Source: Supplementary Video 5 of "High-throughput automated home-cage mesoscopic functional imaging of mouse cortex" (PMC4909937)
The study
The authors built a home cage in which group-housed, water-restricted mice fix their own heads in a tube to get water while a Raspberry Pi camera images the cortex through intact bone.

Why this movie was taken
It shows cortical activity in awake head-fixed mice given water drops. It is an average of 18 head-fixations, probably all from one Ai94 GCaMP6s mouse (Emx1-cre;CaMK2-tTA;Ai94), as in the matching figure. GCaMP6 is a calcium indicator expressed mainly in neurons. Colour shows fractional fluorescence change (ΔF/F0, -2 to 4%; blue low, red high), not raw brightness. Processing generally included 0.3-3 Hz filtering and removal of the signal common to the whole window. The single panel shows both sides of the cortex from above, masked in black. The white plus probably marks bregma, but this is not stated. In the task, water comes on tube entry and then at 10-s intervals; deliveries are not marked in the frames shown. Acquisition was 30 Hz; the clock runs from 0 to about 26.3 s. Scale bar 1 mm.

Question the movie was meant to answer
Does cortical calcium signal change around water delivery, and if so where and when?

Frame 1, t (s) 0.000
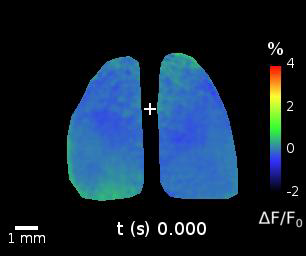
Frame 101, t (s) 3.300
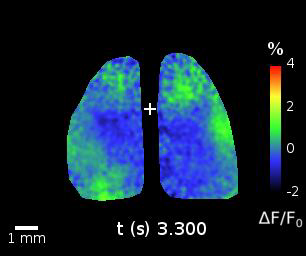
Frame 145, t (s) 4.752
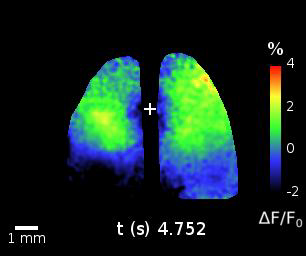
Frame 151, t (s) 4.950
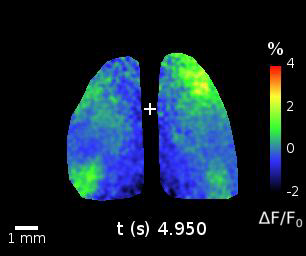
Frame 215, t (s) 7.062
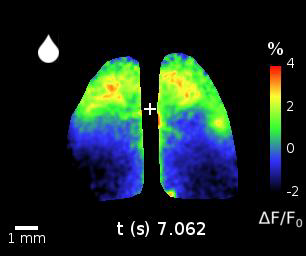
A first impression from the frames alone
Activity between drops is too large for an average of 18 fixations. The movie is described as an average of 18, yet brief unlocked events reach or exceed 4% (veins at 14.26 and 22.57 s, posterior cortex at 15.77 s). If only one fixation contributed, 4% in the mean would need about 72% in that fixation, so many fixations would have to share the event at the same moment. The notes' measurements agree: 0.52% standard deviation away from drops here, 0.58% in an unaveraged recording, and 0.15% in the companion labelled single-trial, close to the 0.14% expected after averaging 18. The two movies may have been exchanged. This would change how every event away from the drops is read, including apparent anticipation and network sequences.

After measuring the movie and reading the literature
Video labelled average looks like one recording
Supplementary Video 4, labelled a single trial, contains the pictures that the paper's Figure 4a presents as an 18-trial average, while Supplementary Video 5, labelled the 18-fixation average, fluctuates about as much as one unaveraged recording, so the two videos were probably exchanged.

The definitive test, averaging the 18 raw fixations, could not be run: the data are available only on request. What follows rests on three movies and the published figures.

The question was whether a movie labelled as the mean of 18 head-fixations can hold large cortical events between water drops. In an average, activity not tied to the clock should shrink about fourfold, leaving mainly the response to water.

The events are there: 3 of 3 named moments in Supplementary Video 5 reach the top of its scale. Between drops it fluctuates by 0.57% in the 0.3-3 Hz band, close to the 0.50% of Video 3, one unaveraged fixation seen through the same window. Video 4, labelled single trial, gives 0.16% and is quieter than Video 5 in all 16,343 pixels. Averaging 18 time-shifted copies of Video 5 yields 0.146%, about Video 4's level.

Figure 4a decides which movie is the average. By eye, 10 of 10 panels are frames of Video 4, down to one small saturated spot. The plotted 18-trial trace agrees with Video 4 to 0.11-0.20% and fits best exactly at the third drop; Video 5 misses it by more than 1.2%. Judged by the figure's own error bars, Video 5 lies 4.7 to 9.6 standard errors away if it were a mean of 18, but 1.1 to 2.3 standard deviations away as a single trial. So Video 4 is the average and Video 5 is not.

That Video 5 is the missing single trial is inferred. Several results limit it. It could not be matched to raw data, Video 3 being another fixation. Averages of two or three fixations are not excluded. Its fine grain is lower than Video 3's, which would suit some averaging, although Video 3's coarse grey steps probably explain this. The two processed movies also differ in slow content, and Video 4 has an unlocked 1.3% feature of its own at 14.26 s. The midline vessel events carry a small movement-like component; the posterior event hardly does. How the exchange occurred is unknown.

The first reader's suspicion is thus supported. It does not weaken the paper's conclusion: frontal cortex responds to water in both movies. It changes how Video 5 should be read: activity between drops, or just before one, is one session's activity and cannot show reproducible anticipation. No correction was found in PubMed Central. This is a useful labelling correction, not new biology.

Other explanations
1. SV5 is an average whose events are time-locked to fixation in 18 sessions (about 1%). Against: SV4 is the plotted average; at 15.77 and 22.57 s its p99 is 0.40 and 0.47% against 3.42 and 2.42% in SV5.
2. Both are one average, filtered differently (<1%). Against: r 0.14-0.29 in a common band. For: SV4 does carry more slow power, so processing differs.
3. SV5 averages 2-3 fixations or another set (about 13%). Not excluded: with n=2-3 the distances from the plotted mean are -1.6 to -1.9, +1.6 to +1.9, and -3.2 to -3.9 SEM, or -1.0 to -1.3, +2.7 to +3.4 and -1.9 to -2.3 against band-passed SV4; SV5's lower grain than SV3 would also fit, though SV3's grain is limited by grey steps. Against: SV5's variance equals SV3's.
4. Colour decoding inflates SV5. Against: decoded SV4 matches Fig. 4a in absolute percent.
5. Motion or vessels make the events. Partly open for 2 of 3: vein frames fit SV3's image gradient above a shifted-map null (R2 0.085 vs 0.003 at 14.26 s; 0.049 vs 0.004 at 22.57 s), equal to about 0.02-0.03 px; the posterior event only 0.013 vs 0.005. This concerns what the events are, not the labelling.

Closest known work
PMC4909937 (opened; source): Fig. 4a shows the true average; left as new is only that the filed SV4, not SV5, is that average.
PMC7332290 (opened, selected passages): the same group's improved cage, showing single-trial and averaged cortical montages in a licking task; same kind of data, no mention of these videos in the passages read.
No published correction was found; the search covers PubMed Central titles and abstracts only, so a publisher notice could be missed.

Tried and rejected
SV5 as the processed form of raw SV3: no; zero-lag r 0.138, best within +-150 kept frames 0.146; higher values only at extreme lags with 60-90 overlapping frames. So SV3 is a different fixation, and the paper's suggested SV3-SV4 pairing gives no frame-by-frame confirmation.
Membership of SV3 and SV5 in the 18 (expected r about 0.24): SV3-SV4 0.28/0.22, SV5-SV4 0.29/0.14, SV3-SV5 0.11/0.03 with narrow/wide exclusion. The narrow values for both pairs with SV4 exceed every shift; the wide ones do not (SV5-SV4: 8% of shifts as large). Not established.
Vessel-darkness maps did not consistently explain the vein frames. Checks failed or returned nothing.

